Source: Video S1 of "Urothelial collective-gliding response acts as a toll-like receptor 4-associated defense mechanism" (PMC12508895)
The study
The authors use two-photon microscopy to film the bladder lining (urothelium) of living, anaesthetised female mice, and ask how its cells behave when the bladder is exposed to tumor cells, bacteria or other immunogenic substances.

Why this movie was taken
It is part of the basic description of the tumor-bearing bladder; a bladder given poly-L-lysine without tumor cells is the control, filmed separately. The bladder was pretreated with poly-L-lysine, which disrupts the urothelium so that tumor cells can engraft, then given MB49 mouse bladder cancer cells; imaging was done 3 days later. MB49 nuclei carry H2B-mScarlet (magenta). Host nuclei carry the ERK sensor EKAREV-NLS (cyan), used here only to show nuclei. The view is a single panel at the basal cell layer, just above the extracellular matrix, at the boundary between clustered MB49 cells and normal urothelium. Endothelial nuclei of capillaries under the urothelium are also cyan and can appear in this plane. One frame every 5 min; clock in h:min, 00:00 to 01:55. Scale bar 100 µm.

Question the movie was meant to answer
How do the normal urothelial cells near the tumor cells behave over about 2 h?

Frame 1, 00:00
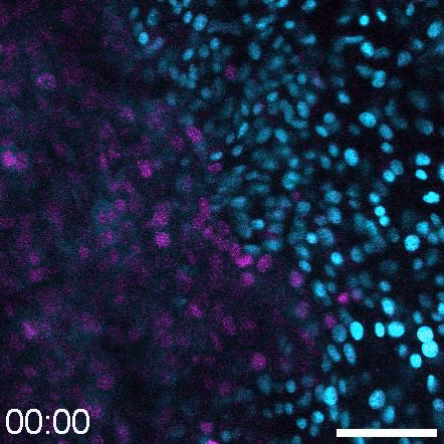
The bladder lining is a stratified epithelium: basal cells sit on the extracellular matrix, intermediate cells lie above them, and large umbrella cells seal the urine-facing surface. In the healthy adult it turns over very slowly and its cells mostly keep their places, but injury is known to make basal and intermediate cells proliferate and rebuild the layer. Here poly-L-lysine opened that barrier before MB49 cells were given, and they have had three days to engraft. In other work the polymer stripped mainly umbrella cells, and the barrier recovered within about 3 h in explants (PMC6780635), so lasting change at day 3 need not come from it alone. The movie asks whether normal cells beside the tumor stay put, retreat, or move, singly or together.

At the start, MB49 cells already form a broad colony whose H2B-mScarlet nuclei meet the host epithelium along an irregular front. A few lie among host nuclei, so the border is not sealed, although overlap in depth could contribute. Host nuclei are small and closely packed near much of the front, and larger, brighter and more widely spaced farther away. That may reflect crowding, regeneration or a different cell layer cut by a tilted plane. Some elongated or curved nuclei could be capillary endothelium rather than urothelium. The sensor marks only nuclei here, so its brightness does not report ERK activity, and one frame cannot show whether any cell is migrating.

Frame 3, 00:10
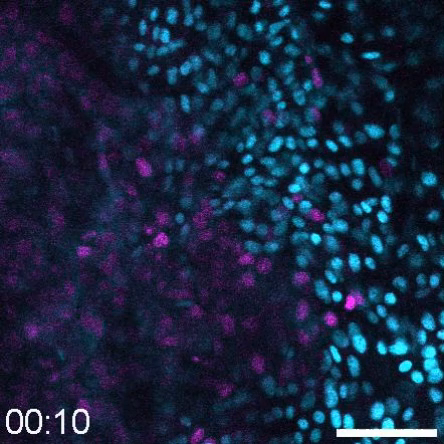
Normal urothelial cells beside the tumor are already on the move, and neighbours are moving together. Outer host nuclei run along the border, and those by its upper end run obliquely away from it, so the stream already fans out over both 5-min steps. They cover about 10 to 22 µm in 10 min, while host nuclei beside the colony's bulge move only about 2 to 6 µm. MB49 nuclei along the colony edge hardly shift, so drift of the whole field cannot explain this. A few MB49 nuclei inside the host territory move about 10 µm, perhaps carried along by their neighbours.

Shared direction with neighbours kept together suggests a sheet held by cell junctions and crawling on the matrix, as in healing epithelia elsewhere, although over 1 µm/min is fast for that. Passive shear of a soft bladder wall could look the same; a pulse of it should stop or reverse, while migration should persist. Some MB49 nuclei among the host cells brightened almost in place, probably from a change in depth, so they are not evidence of fresh invasion.

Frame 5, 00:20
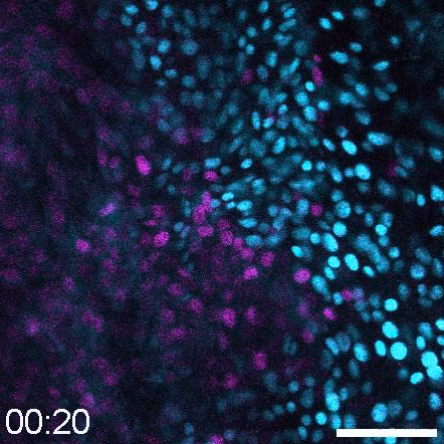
Normal urothelial cells keep moving together, in much the same directions as before, so this now looks less like a brief tug on the bladder wall. Host nuclei well back from the tumor cover roughly 10 to 16 µm in 10 min, spread over both 5-min steps, and those by the upper end of the border about 13 to 22 µm, still running away from the colony. Those in between go about 4 to 9 µm. The MB49 colony itself backs up by about 4 to 5 µm against the stream, and many host cells beside it edge back by the same amount. That is probably a shift of the whole tissue, so relative to the colony those host cells stay nearly still, the outer ones slide faster than they appear to, and the border neither advances nor retreats.

A graded speed means neighbouring cells must slide past or stretch against each other. Probably the outer cells crawl while those at the front are held back by crowding, by the tumor or by firmer matrix attachment, but slow, continuing tissue deformation could produce the same gradient. MB49 cells among the host nuclei still move unequally: some drift about 6 or 7 µm with or across the host flow, and one hardly moves, so the host cells do not simply carry them all. MB49 nuclei at the front brightened in place, as the focal plane shifted in depth, rather than by invading.

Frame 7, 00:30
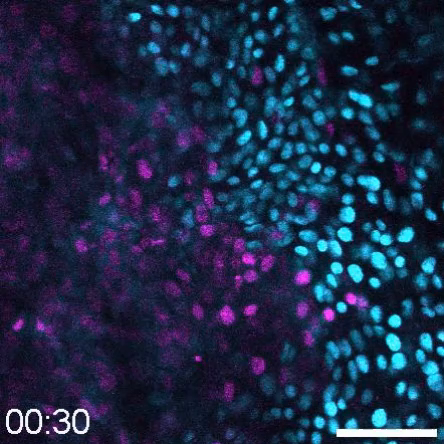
Normal urothelial cells have now streamed together for 30 minutes, and their path bends with the tumor border. Beside the upper stretch of the front, outer host nuclei move obliquely along it by about 16 to 21 µm in 10 min. Where the border turns around the bulging colony, they turn too, moving 10 to 16 µm, and only about 5 to 8 µm further along. MB49 nuclei on the bulge stay within about 2 µm, so the sheet slides past the colony rather than into it. The colony may act as an obstacle that steers crawling cells, though sustained tissue deformation could also curve this way.

One MB49 cell among host cells moves about 6 µm against the stream while others drift with it, suggesting it crawls itself or sits in another layer. Within the colony, one MB49 nucleus narrows to a compact bar, possibly a metaphase plate. Two compact bodies flank another nucleus's former site, perhaps separating daughters, though a focus shift could mimic either.

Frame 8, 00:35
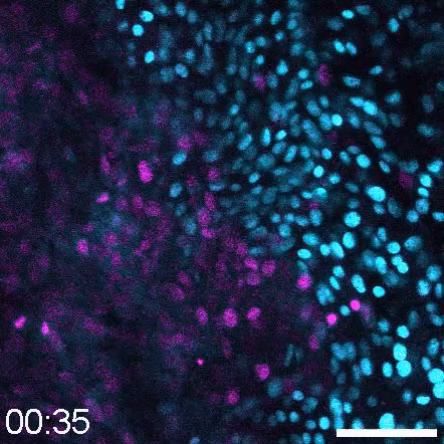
The normal urothelium keeps streaming past the tumor for a seventh 5-min step, and the colony is displaced too, this time in the stream's direction. Outer host nuclei move about 8 to 12 µm along the border, but many MB49 nuclei in the colony move roughly 3 to 5 µm the same way, up to about 7 µm at its lower edge. The apparent host speed-up is therefore probably a shift of the whole bladder wall, leaving a typical net host slide of only about 3 to 6 µm, no faster than before. Host nuclei beside the bulge move only about 4 µm, so they barely advance relative to the colony, while those against its upper flank move about 7 µm and still slide past it.

One MB49 cell among the upper host cells stays nearly still while neighbours pass by 7 to 10 µm, so it is probably anchored or in another layer. The two compact bodies in the colony persist, now about 27 µm apart instead of 22, which fits separating daughters; the bar-shaped nucleus is lost from view, so its division remains unproven.

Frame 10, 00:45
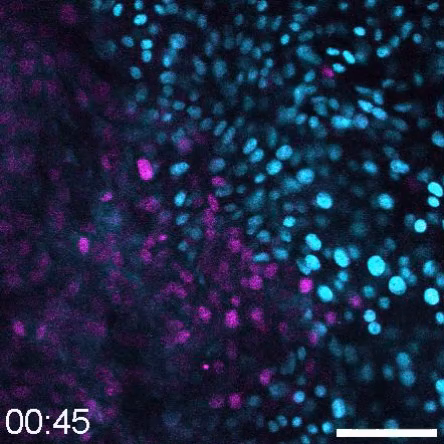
Normal urothelial cells still stream past the tumor, including the row against the colony's upper flank. Host nuclei there advance about 8 to 11 µm in 10 min, as they did in the preceding quarter hour, while a bright MB49 nucleus beside them hardly moves. That looks more like host cells sliding past the colony than wall movement, although MB49 nuclei at the lower edge shift about 2 to 6 µm. Farther out, traceable host nuclei cover about 9 to 18 µm in the same direction. Another MB49 nucleus on the flank moves about 9 µm with the hosts, perhaps dragged along.

Beyond the front, large round nuclei brighten almost in place as many small, packed ones fade. The plane is probably now cutting intermediate cells above the basal layer, so this is neither cell loss nor growth, and it supports the earlier idea of a tilted plane. The possible daughters inside the colony dim and draw slightly closer, from about 27 to 23 µm, while the outer one rounds up. Separated chromatin can do this as telophase proceeds, so a division is plausible, but no metaphase plate was seen before it.

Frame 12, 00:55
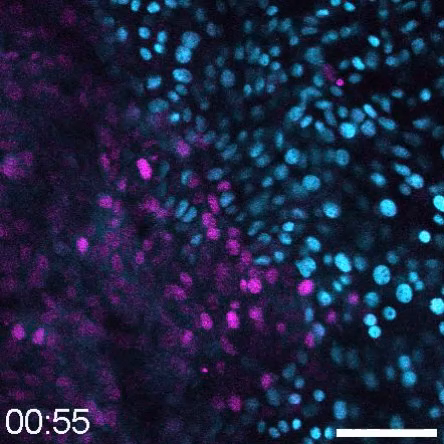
Normal urothelial cells keep streaming past an almost stationary tumor, which makes whole-wall movement a weaker explanation than in the last two intervals. Most traceable MB49 nuclei shift only about 1 to 4 µm in 10 min. Meanwhile, host nuclei along the upper flank advance about 11 µm, and those beyond the bulge mostly 7 to 13 µm. Far up the border, hosts move 13 to 18 µm, some veering away from the colony before the stream bends along it. Host nuclei at the bulge tip and below it cover only 2 to 5 µm, so speed drops where the sheet rounds the colony, perhaps through crowding or firmer attachment.

A flank MB49 nucleus again moves about 9 µm with the hosts, consistent with being dragged. Beside the stationary MB49 nucleus among the upper hosts, a small, bright body appears, then shifts roughly 10 µm in 5 min in the stream's direction while the nucleus dims. It could be condensed chromatin shed by a dying cell, but a separate fragment coming into focus is equally possible.

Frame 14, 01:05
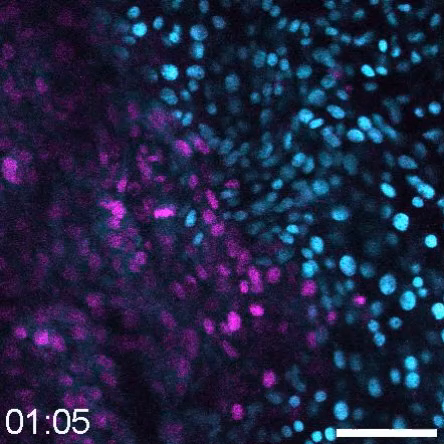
Normal urothelial cells are still streaming past a nearly fixed tumor, and they slow as they round it. Host nuclei by the upper border advance about 7 to 19 µm in 10 min, many of them now obliquely up and away from the colony. Those along the flank move about 3 to 10 µm and those beside the bulge only about 2 to 8 µm, while most traceable MB49 nuclei shift 1 to 4 µm. Faster cells therefore close on slower ones: one large host nucleus covers 19 µm and the nucleus ahead about 8 µm, so their gap shrinks from about 46 to 35 µm. The sheet is probably compressing there, or cells at different depths are sliding past each other.

The MB49 nucleus among the upper hosts, which I called anchored, now drifts about 7 to 9 µm downstream, so it is at best loosely held. The small body beside it moves about 11 µm, near host pace, and pulls away before fading, as a fragment carried or engulfed by host cells might.

On the colony's flank, the bright oval MB49 nucleus loses its outline: small curved H2B-mScarlet pieces gather round it at 01:00, and by 01:05 a dim, irregular band with separate fragments takes its place. That resembles nuclear fragmentation in a dying cell, though a focus shift over several nuclei could mimic it. Deeper in, chromatin that is clumped at 01:00 forms a bright bar by 01:05, a probable metaphase plate.

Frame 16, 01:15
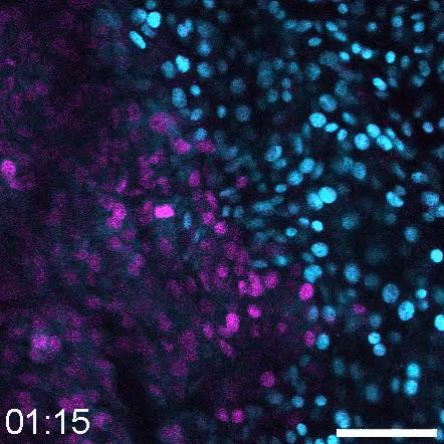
Normal urothelial cells keep streaming, and their path now reads as one continuous arc around a fixed colony. By the upper border, host nuclei advance 10 to 17 µm in 10 min, the fastest veering away from the tumor. Farther out, nuclei move 9 to 17 µm and turn progressively. Beyond the bulge, outer ones still cover about 7 to 12 µm, so the slowdown I described there mainly affects cells close to the tumor, which move about 3 to 6 µm. Three neighbouring outer nuclei nearly keep their spacing, as junction-linked cells would. Most traceable MB49 nuclei shift under 5 µm, so sliding past the colony remains the better reading, although local tissue shear is not excluded.

A flank MB49 nucleus moves about 10 µm, so tumor cells at the interface are not all fixed.

Inside the colony, the compact MB49 bar stays put and thickens across its long axis. That strengthens the case for a metaphase plate, perhaps nearing anaphase, but tilt could also widen it and no daughters have separated.

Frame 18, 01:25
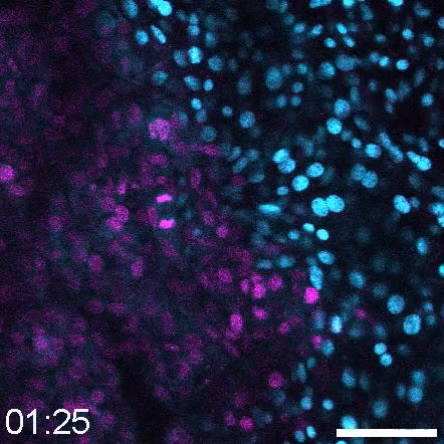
An MB49 cell inside the colony divides, confirming the metaphase plate suspected at 01:15. By 01:20 its single H2B-mScarlet bar has split into two parallel bars about 24 µm apart, centred where the plate was. By 01:25 they are hardly farther apart and the lower one is thicker, so anaphase took under 5 min and telophase has probably begun. Cytokinesis cannot be seen, since only chromatin is labelled. The colony is thus proliferating in place while the host sheet streams past.

Normal urothelial cells keep that arc, moving 13 to 21 µm in 10 min by the upper border, 14 to 17 µm farther out and 8 to 15 µm beyond the bulge. The division site and many MB49 nuclei deeper in the colony barely move. Along its lower edge, however, MB49 nuclei shift about 4 to 11 µm, nearly as much as some nearby hosts, so local tissue deformation probably adds to migration there.

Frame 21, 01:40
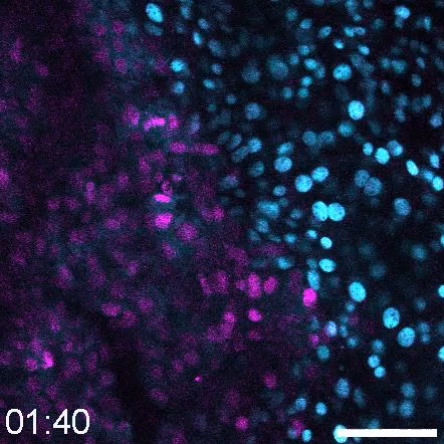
Host cells by the upper border turn: at 01:25 they were still running obliquely away from the tumor, and over these 15 min they head almost straight up its edge, by about 15 to 22 µm. As they leave, MB49 nuclei come into view almost in place in the strip beside them, so the host sheet has receded locally by a few tens of micrometres, although a change in depth may have uncovered the tumor cells. Farther out, host nuclei still move 12 to 20 µm past the bulge, perhaps a little more slowly, while several nearer it move only 2 to 8 µm. MB49 nuclei at the lower edge shift about 4 to 6 µm inward, so the hosts' inward turn there is partly shared tissue movement; their larger downstream motion is not.

A second MB49 cell enters mitosis beside the colony's upper border. Its large, mottled H2B-mScarlet nucleus breaks into clumps by 01:30, then gathers into a bar by 01:35 that persists at 01:40. This fits chromosomes aligning into a metaphase plate, though none have separated. In the earlier division, the lower daughter's chromatin broadens and rounds while the upper stays a bar, and their gap narrows from about 25 to 22 µm. That suits telophase and nuclear reassembly, with tilt possibly adding to the difference.

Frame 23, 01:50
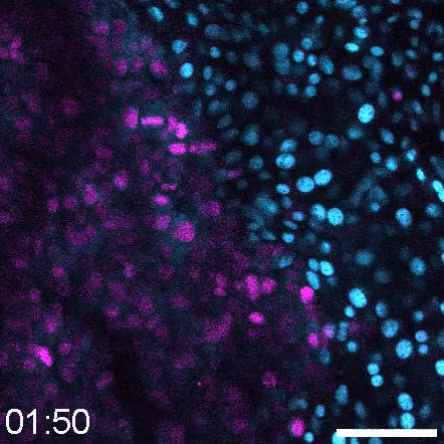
Normal urothelial cells keep flowing, and their paths now resemble part of a swirl. Host nuclei by the upper border move about 17 to 18 µm in 10 min up along the tumor edge; those further along turn away from it at about 8 to 10 µm. Outer ones curve back past the bulge at 10 to 13 µm. Slow host cells beside the bulge, moving about 3 to 5 µm, lie near the centre of this turn, so I probably gave the colony too much credit for steering it. Coordinated crawling around a slow patch fits; local tissue twisting remains possible, although most traceable MB49 nuclei shift only 1 to 4 µm.

The second mitotic MB49 cell holds a sharper metaphase bar, still without separation after about 15 min. Daughter chromatin from the first division dims, its gap steady near 22 µm, consistent with decondensation or focus change. One MB49 nucleus appears among outer hosts, too suddenly to prove invasion.

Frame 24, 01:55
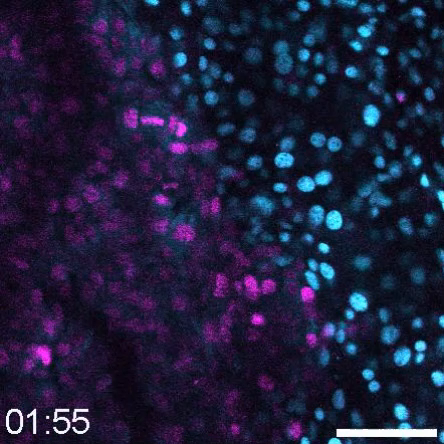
Normal urothelial cells end the two hours still flowing collectively, turning around a slow patch of their own sheet. In these 5 min, host nuclei by the upper border move about 10 to 13 µm up along the tumor edge, those further along about 4 to 6 µm away from it, and outer ones about 6 to 11 µm back past the bulge. Three large host nuclei between these streams shift only about 1 µm, which supports the swirl and places its centre within host tissue. Two close pairs of outer nuclei nearly keep their spacing, as junction-linked cells would.

Most traceable MB49 nuclei move under 3 µm. The one among outer hosts drifts about 4 µm with its neighbours, so it is probably carried. The second mitotic cell remains in metaphase.

Persistence favours collective crawling, perhaps an injury-repair response, over a passive tug, though slow tissue twisting is not excluded. This movie alone cannot separate tumor effects from poly-L-lysine damage.

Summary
Urothelium is normally a slow-turnover layer anchored to matrix. Here poly-L-lysine had opened it, and MB49 cells had formed a colony against the host cells. From the first 10 min, host nuclei moved together, outer ones usually at 1 to 2 µm/min, along the tumor border or obliquely away from it rather than into it. By 00:30 their path visibly curved. The flow pattern then turned: cells by the upper border, which had run away from the tumor, angled upward from about 00:55 and ran straight up its edge after 01:30. By 01:55 the flow formed part of a swirl: up along the upper border, away from the tumor, then back past the bulge, around nearly still host nuclei. The colony drifted only about 12 µm in all, in small shifts (00:20, 00:35, 01:25, 01:40), so tissue movement contributed little. Most of the border held, but after 01:30 host cells receded along its upper stretch and MB49 nuclei came into view there. One MB49 cell separated its chromosomes by 01:20, another reached metaphase by 01:35 and stayed there, and a pair at 00:30 probably came from an earlier division. One flank nucleus seemed to fragment at 01:00 to 01:05, possibly a dying cell. From about 00:45 fewer small nuclei and relatively more large ones were in view, probably because the plane cut intermediate cells.

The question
Normal urothelial cells near the tumor migrate collectively, in a curved stream along the border, while most of the colony stays in place. The movie answers clearly that they move, together and persistently: the 00:00–00:30 frames show sustained flow, 00:55–01:25 the arc past a nearly fixed colony, and 01:30–01:55 the turn around slow host cells. Movement is not uniform, because cells at the swirl's centre and beside the bulge lag. Nuclei alone cannot show protrusions or fully exclude slow tissue twisting, and some elongated nuclei may be endothelial. The cause needs the paper's other movies. In the one without MB49 nuclei, which appears to be the poly-L-lysine control, nuclei keep their places within about 2 µm over the same time. That, and the recovery of poly-L-lysine-treated explants within hours (PMC6780635), points to the tumor rather than the pretreatment. In another, host nuclei moving about 4 to 10 µm per 5 min slow to about 1 µm once the Src inhibitor dasatinib is given, which favours active crawling. These are single movies, and how tumor cells trigger the crawling remains open.

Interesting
1. The stream turns around slow cells within host tissue (clearest at 01:55), and its upper arm swings from away from the tumor to up along it. This could be a vortex in a confined sheet, or host cells pinned to matrix. I am fairly sure of the pattern, not the cause. Membrane and matrix labels with volumetric imaging, plus Rac or myosin inhibition, would test it.

2. Large host nuclei often lie in close pairs (01:25, 01:55), and some outer pairs travel together. Umbrella cells are known to be binucleate and polyploid (PMC11822673), so some pairs may share one cell; junction-linked neighbours or recent sisters fit too. Pairing is fairly certain, its meaning is not. Membrane labelling with keratin-5 and uroplakin staining would decide.

3. Scattered MB49 cells drift with hosts, lag, or move against them (00:20–01:05), and one flank cell repeatedly keeps pace. Host flow might disperse tumor cells. I am moderately sure of the drift and unsure of dispersal, since depth changes alter visibility. Tracking in 3D while blocking host migration would test it.

